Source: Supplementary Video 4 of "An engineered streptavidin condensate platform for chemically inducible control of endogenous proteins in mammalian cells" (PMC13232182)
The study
The authors make synthetic protein condensates containing streptavidin and use CRISPR knock-in to put a short streptavidin-binding peptide (SBP) on endogenous proteins. Biotin binds streptavidin far more tightly than SBP does. They test what this does to the tagged proteins and to the cell processes that depend on them.

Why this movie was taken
It tests the tool on cytoplasmic dynein, a microtubule motor whose cargoes include early endosomes. Human HT-1080 cells, with both copies of the dynein heavy chain gene tagged (SBP-mNeonGreen-DYNC1H1), express PB1-streptavidin, the condensate scaffold, which carries no fluorescent label here. Left panel: endogenous tagged DYNC1H1 (green). Middle: HaloTag-RAB5A, an early endosome marker, stained with a far-red HaloTag dye (magenta). Right: merge with clock. Live fluorescence imaging, one frame every 30 s, from -3 to 30 min; 2 mM biotin is added at time 0. Scale bar 10 µm.

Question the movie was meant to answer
Where are tagged dynein and RAB5A-positive vesicles in the cell before and after biotin, and does either distribution change, and when?

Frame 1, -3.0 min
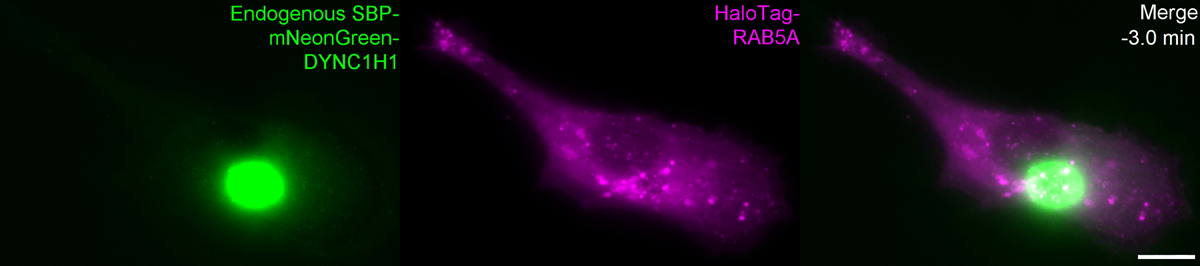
Cytoplasmic dynein is being held captive in this cell. Dynein is a two-headed motor built around the heavy chain DYNC1H1. With dynactin and cargo adaptors, it walks toward microtubule minus ends, usually near the centrosome beside the nucleus. Early endosomes, marked by RAB5A, are normally drawn inward by dynein and outward by kinesins, so their distribution reads out the balance between the motors. Here both DYNC1H1 copies carry SBP, so streptavidin in the PB1 scaffold can bind essentially the whole dynein pool. Biotin should occupy those sites and free the motor, testing whether released dynein can again move cargo.

Before biotin, tagged DYNC1H1 is concentrated in one roughly 10 µm body, presumably the unlabelled condensate. The rest of the cytoplasm has only a faint haze and a few dim specks, although the saturated display and out-of-focus glow prevent any estimate of the free fraction. RAB5A vesicles are spread through the cell body and out to the tip of the long process, as expected if inward transport is weak. However, many also lie centrally, around or over the condensate, so dispersal is incomplete. Overlap in this projection does not show that they are bound to it. One still frame cannot show whether the vesicles are moving.

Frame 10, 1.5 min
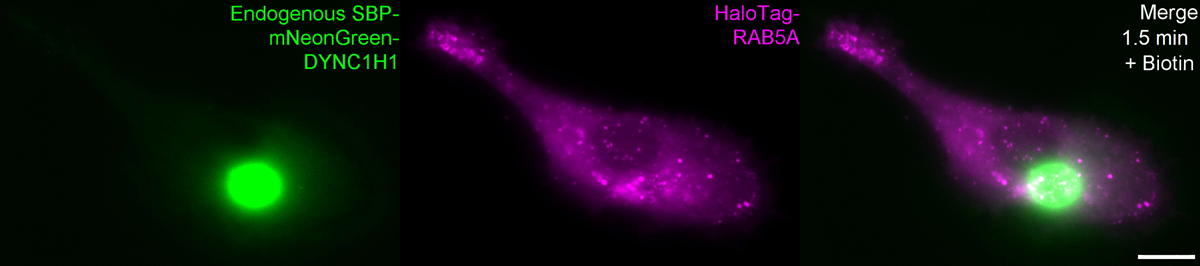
Dynein is still held in the condensate 1.5 min after biotin was added. The DYNC1H1 body keeps its place; its bright area has shrunk by about 15%, a slow decline that began before biotin, and the surrounding haze shows no rise, though saturation could hide early loss from the core. A delay is plausible: biotin must enter the cell and reach the scaffold, and it can claim a streptavidin site only when SBP lets go. Dynein must then diffuse out of the dense body.

The RAB5A endosomes show no inward shift, although they change position between frames, so they are not frozen. At the tip of the long process, RAB5A puncta go from about 10 to 17. The tip is already widening and gaining RAB5A signal before biotin, but most of the extra puncta appear from time 0 onward. Dynein has not yet been released, so it cannot be the cause; unopposed kinesin transport or local endocytosis could explain the gain, as could a shift in focus or a disturbance when medium was added. The opposite, broad end of the cell draws in by about 3 µm, also beginning before biotin, probably as ordinary cell motility.

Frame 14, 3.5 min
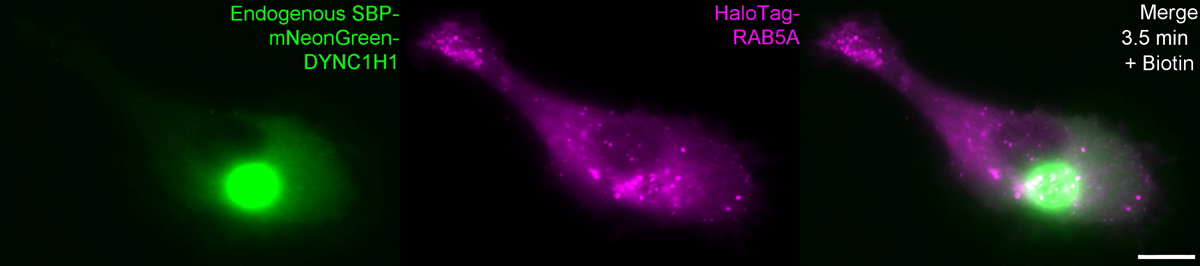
Dynein is now escaping from the condensate into the cytosol. Diffuse DYNC1H1 signal starts rising at about 2 to 2.5 min and climbs steadily to 3.5 min, most clearly in the broad end of the cell beside the condensate. Glow from the condensate should form a smooth halo, but this haze fills out to the cell margin and leaves the nucleus dark, as expected for a motor complex too large for nuclear pores. Biotin has therefore probably begun occupying streptavidin sites that SBP vacates. The long process gains much less, perhaps because it is thinner, farther away and partly screened by the nucleus. The condensate's apparent size hardly changes, so much dynein probably remains inside, though saturation hides the loss.

RAB5A endosomes have not clearly redistributed. Puncta look somewhat more numerous around the condensate at 3.5 min, a possible first inward movement, but their frame-to-frame shuffling is similar in size, and the process tip stays crowded. Released motors must still engage dynactin, adaptors and cargo.

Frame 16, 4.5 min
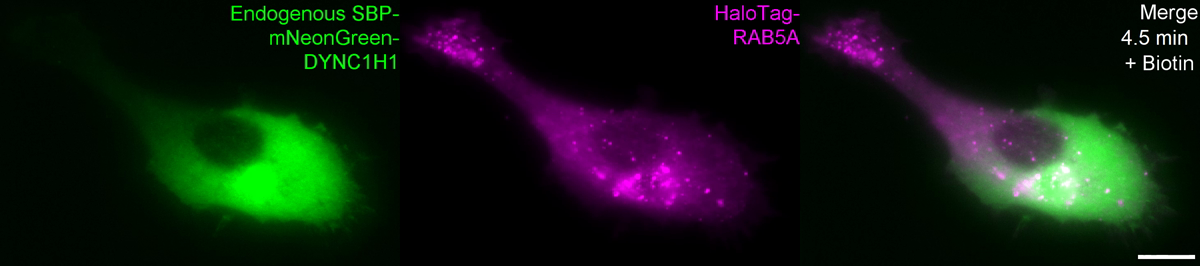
Dynein now leaves the condensate in a burst, over about a minute. By 4.0 min the sharp round body blurs into an irregular cloud of DYNC1H1, with signal falling off toward the cell edge. By 4.5 min the motor fills the broad end almost evenly, outlining the dark nucleus, while the bright core has shrunk, so the store is draining. A lag followed by rapid release fits biotin progressively filling the streptavidin sites. Each dynein carries two SBP tags, so probably neither can rebind once free sites become scarce. The scaffold is unlabelled here, but in the same study's kinesin-1 (KIF5B) movie a labelled scaffold stays intact after biotin while its client leaves, so the scaffold probably remains here too.

Endosomes in the broad end respond almost at once. The brightest RAB5A vesicle there moves about 6 µm toward the condensate and nucleus between 3.5 and 4.5 min, and outlying puncta thin by roughly half while the cell margin holds still. This is where dynein has just become abundant, and in HeLa cells dynein drives most long inward runs of early endosomes (PMC3167862), so restored transport is the likely cause.

At the process tip, where DYNC1H1 is still scarcely above background, RAB5A puncta stay crowded and rise slightly, to about 25. The response is therefore local. Dynein is spreading past the nucleus toward the process; diffusion of a megadalton-sized complex from one source would be enough to explain that front.

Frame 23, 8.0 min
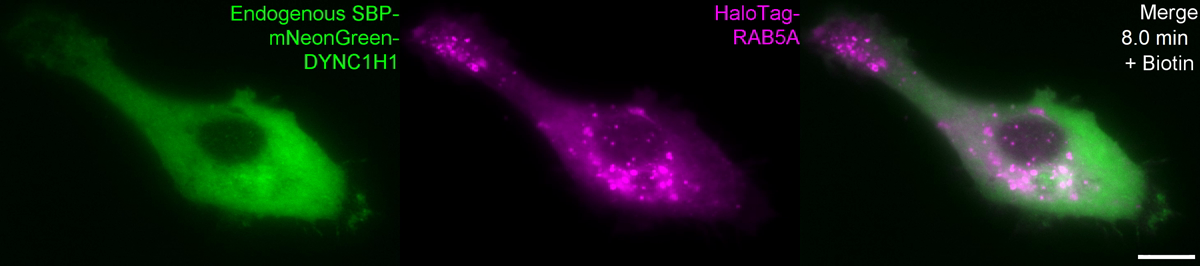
Dynein finishes its main emptying from the condensate and spreads through the cytoplasm. The bright DYNC1H1 core shrinks and is largely gone by 5.5 to 6.0 min, leaving small irregular foci beside the nucleus that dim by 8.0 min without vanishing. The brightest foci lie mostly in a gap between two groups of RAB5A endosomes, about where the middle of the condensate was. Dynein retained on the emptied scaffold is therefore a likely source, with the centrosome an alternative. As the broad end dims, DYNC1H1 rises along the long process and roughly doubles at its tip, as expected when a single source spreads by diffusion. The nucleus still excludes it.

The inward shift of RAB5A endosomes that began in the broad end is now nearly complete there: by 6 to 7 min only a few outlying puncta remain. From about 6 min, puncta also gather around the nucleus, and two groups form on either side of the gap. The persisting scaffold may keep them apart by occupying that space, but it cannot be seen here.

The process tip has barely changed. Its puncta ease from about 25 to 20, while their total signal stays the same. Endosomes thus respond first where dynein is plentiful and not yet where it is scarce. Individual runs are mostly too fast to follow at 30 s intervals.

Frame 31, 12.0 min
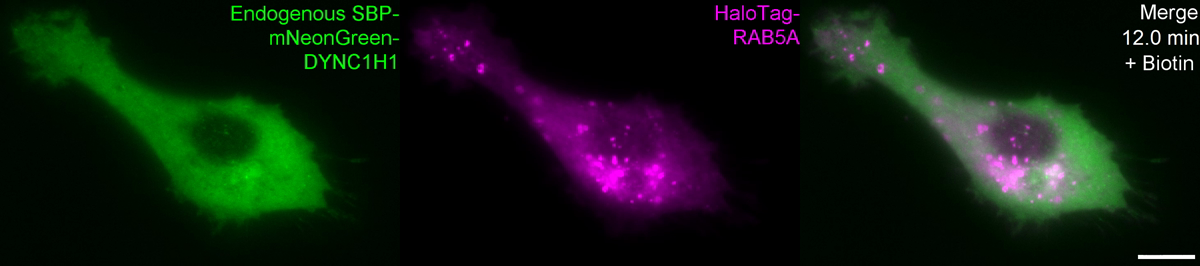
Freed dynein now reaches the far process in quantity, and early endosomes leave it. DYNC1H1 at the process tip more than doubles between 8 and 12 min, and over the same minutes the RAB5A crowd there thins from about 20 puncta to about 12, losing a third of its signal. A few puncta appear along the shaft and at the base of the process. That coincidence fits minus-end transport restarting as the motor arrives, though this movie does not mark microtubules or the centrosome. The endosome groups beside the nucleus hold rather than visibly gain: their share of the punctate signal rises only slightly. Conversion of endosomes to a RAB5A-negative stage, or a focus change, could therefore account for some of the loss at the tip.

DYNC1H1 becomes nearly even between the broad end and the shaft of the process, so its redistribution is almost complete. Small foci persist beside the nucleus and change position. Most lie beside rather than on the brightest RAB5A vesicles, in or at the edge of the gap between the two groups. Dynein left on the scaffold or gathered at the centrosome fits this better than motors riding on endosomes, but projection overlap prevents a firm choice.

The broad end retracts slightly, leaving thin fibres, probably ordinary motility.

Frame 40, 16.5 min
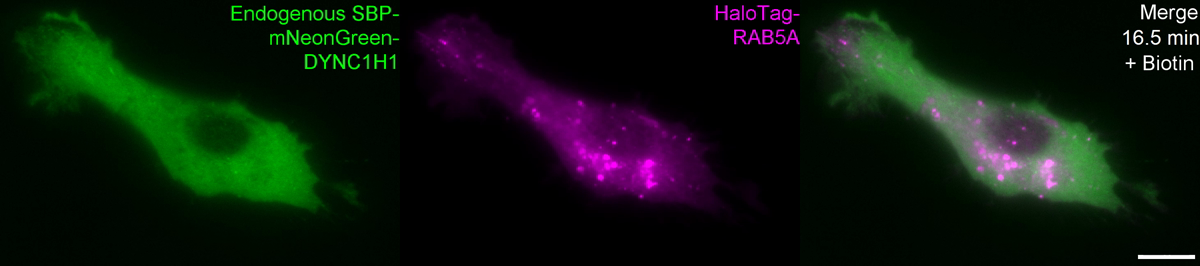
Dynein-driven clearance of the far process is now close to complete, and the endosome system is settling into a central distribution. RAB5A puncta at the process tip drop from several bright ones at 12 min to a few small, dim ones by 13 to 14 min, and stay sparse. RAB5A puncta dim slightly across the whole cell at the same moment, perhaps through focus, but the tip loses far more than the rest. Puncta accumulate at the base of the process by 16 to 16.5 min, consistent with inward traffic, though their origin cannot be traced.

Beside the nucleus, RAB5A endosomes reorganise into two groups. One tightens into a compact, bright, partly elongated cluster from about 15 min, while the other loosens into separate large puncta. Endosome clustering or homotypic fusion could explain this, but resolution cannot distinguish them.

DYNC1H1 stays nearly uniform and excluded from the nucleus, so its release has reached a plateau. The scattered juxtanuclear dynein foci fade to a minimum at 13.5 to 14.5 min, which weakens the case for a large retained pool. One compact DYNC1H1 spot then stands out beside the nucleus, at the inner edge of the compact RAB5A cluster. It may be the centrosome, where dynein is seen in late-interphase HeLa cells (PMC2772020).

The process thickens and its tip extends fine protrusions as the broad end narrows, probably ordinary motility.

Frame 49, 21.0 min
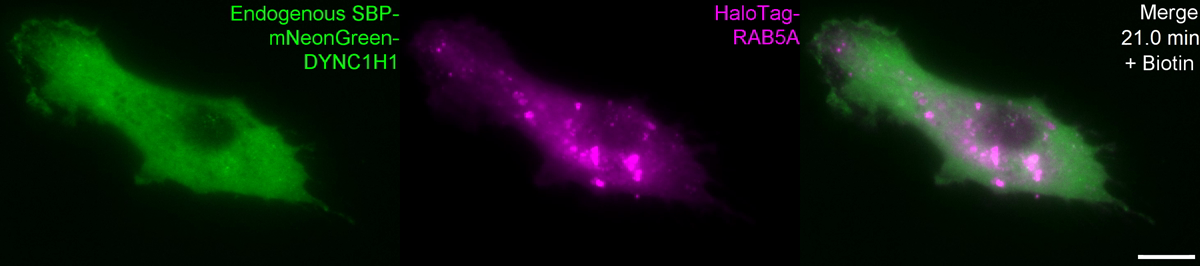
Dynein has reached a steady state in the cytosol, and the early endosomes keep the central distribution it helped establish. DYNC1H1 stays even from end to end and excluded from the nucleus and does not re-accumulate in a large body, as expected if biotin keeps the streptavidin sites occupied. Against this pool, one compact DYNC1H1 spot persists beside the nucleus, at the inner edge of the compact RAB5A group. A stable single spot next to gathered endosomes suits a centrosome, but a scaffold remnant is not excluded. Short DYNC1H1 streaks also come and go in the process. They may be dynein at growing microtubule plus ends, which endogenously tagged human dynein follows in HeLa cells (PMC13016606), but membrane folds could look similar.

RAB5A puncta stay sparse at the process tip, while those beside the nucleus crowd into fewer, larger bright masses, by clustering or fusion. At the base of the process, two touching puncta stay together for minutes, then appear as one at 21 min. This could be homotypic fusion or simply overlap. They make little net inward progress, so not every endosome is being hauled to the centre.

The process broadens with a ruffling tip while the opposite end narrows to a trailing fibre. That could mean migration toward the process, but the evidence is thin.

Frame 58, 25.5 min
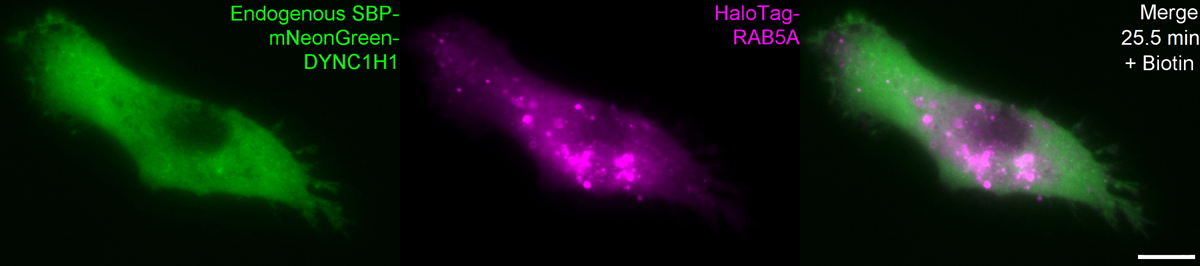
Dynein remains free, and the endosomes keep their central distribution. DYNC1H1 stays diffuse through the cytoplasm 25 min after biotin and does not return to a large body, as expected from near-irreversible biotin binding. The juxtanuclear DYNC1H1 spot persists and briefly shows as two or three points near 22.5 to 24 min. At 23 and 24 min, short bright DYNC1H1 streaks also appear near the margin of the end opposite the process, each lost within a frame or two. They resemble dynein on growing microtubule plus ends, though 30 s intervals cannot show growth.

RAB5A endosomes continue to gather in the two juxtanuclear groups, which become broader and more lobed, with separate puncta visible within and around them. This favours dynamic clustering over complete fusion. The groups stay apart rather than converging on one point, and the dynein spot sits at the inner edge of one of them. A few puncta still change position along the process and more collect at its base, but the tip does not refill, suggesting that inward transport now balances outward traffic and new endosome formation. A faint RAB5A ring appears on the process side of the clusters at 25 to 25.5 min, probably the membrane of a swollen endosome or macropinosome.

The end opposite the process replaces its single fibre with several finger-like projections, which may be retraction fibres or new protrusions.

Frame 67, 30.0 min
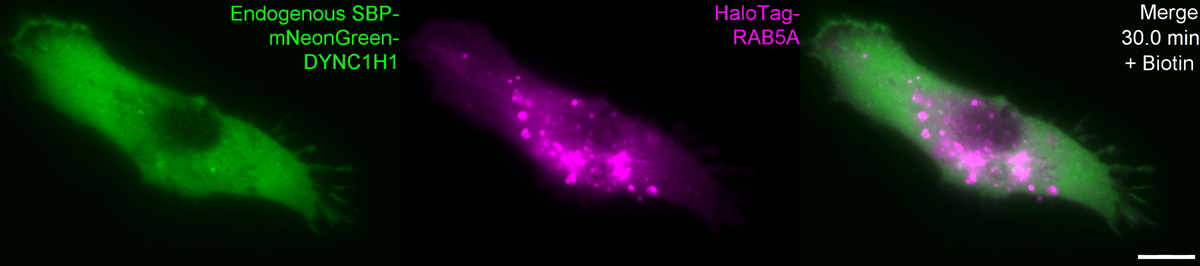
Dynein stays released to the end of the movie: DYNC1H1 remains diffuse and outside the nucleus, with one persistent juxtanuclear spot, a few small foci and no renewed capture in a large body. The motor was freed mainly between 2 and 6 min. RAB5A endosomes moved inward in the broad end at 4 to 5 min, as dynein flooded it, and left the process tip mainly over 8 to 13 min, as dynein arrived there. That matching order supports released dynein driving the shift, although this single cell has no biotin-free comparison.

The endosomes keep their central distribution but remain active. The two juxtanuclear groups change outline without converging, with the dynein spot at the inner edge of one. The process tip loses more of its sparse puncta while larger ones line up at the base of the process, so many endosomes stop there rather than joining the groups. By 28 min, bright RAB5A puncta also lie on the outer side of the group farther from the process, so traffic probably still runs both ways.

The faint RAB5A ring brightens by 27 min, lies beside a large vesicle by 28 min, gains bright spots on its rim by 28.5 min and is a bright body by 29.5 min. A swollen endosome or macropinosome is probably gaining RAB5A, by recruitment or by docking and fusion with smaller endosomes, which this resolution cannot separate.

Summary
Dynein carries early endosomes toward microtubule minus ends while kinesins carry them outward, so RAB5A position reflects the balance between them. Before biotin, SBP-tagged DYNC1H1 is concentrated in one body, presumably the streptavidin condensate, and RAB5A vesicles extend from the cell centre to the tip of the long process. Biotin occupies streptavidin sites as SBP lets go. Cytosolic dynein begins rising at 2–2.5 min, leaves in a burst around 4–4.5 min, and the bright body is largely gone by 5.5–6 min. Dynein then spreads into the process and is nearly even by 12 min, remaining outside the nucleus. Endosomes follow place by place: the broad end beside the condensate starts to clear at 4–5 min, puncta gather around the nucleus from about 6 min, and the process tip thins mainly from 8 to 13 min, as dynein reaches it. Both distributions then hold broadly to 30 min, although endosomes keep regrouping beside the nucleus and at the base of the process. Dynein does not re-accumulate in the large body.

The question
The movie clearly shows where both markers are and that both redistribute. DYNC1H1 goes from a single body (-3 min) through partial release (3.5 min) to a diffuse cytoplasmic pool (12–30 min). RAB5A vesicles go from dispersed and crowded at the process tip (-3, 3.5 min) to mainly central, with the tip thinned (12 min) and almost empty (21, 30 min). Dynein moves first, mostly at 2–6 min; endosomes follow at 4–5 min in the broad end and at about 8–13 min at the tip. Causation is only partly answered. The order and place fit restored dynein transport, and in the study's companion movie late endosomes (RAB7A) likewise leave the cell tip as dynein arrives. But this is one cell without a biotin-only control, and saturation hides the retained fraction and the earliest release.

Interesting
First, the endosome response is local. In the broad end it comes within about a minute of the dynein burst, while at the tip it waits several minutes, until DYNC1H1 there has risen several-fold. The main delay is therefore probably dynein's diffusion across the cell, with assembly on dynactin and adaptors adding little. The timing is fairly certain, the cause less so; early endosomes can also use the minus-end motor KIFC1 (PMC7737607). Faster imaging of labelled adaptors, and release at a chosen distance from the endosomes, would test this.

Second, endosomes form two groups that never converge, on either side of a gap where the condensate had been. In the companion KIF5B movie a labelled scaffold stays intact after biotin, so an emptied scaffold may be an unseen obstacle here. From about 15 min a persistent DYNC1H1 spot lies at the inner edge of one group and may be the centrosome. Both ideas are tentative because of projection overlap. Confocal stacks with labelled scaffold and centrosome would test them.

Third, the narrow process broadens into a ruffling front after release, while the opposite end narrows. The tip was already widening before biotin, so ordinary motility is the simpler explanation and confidence in a dynein effect is low. Tracking many cells with biotin, without it, and in untagged cells given biotin would separate these.

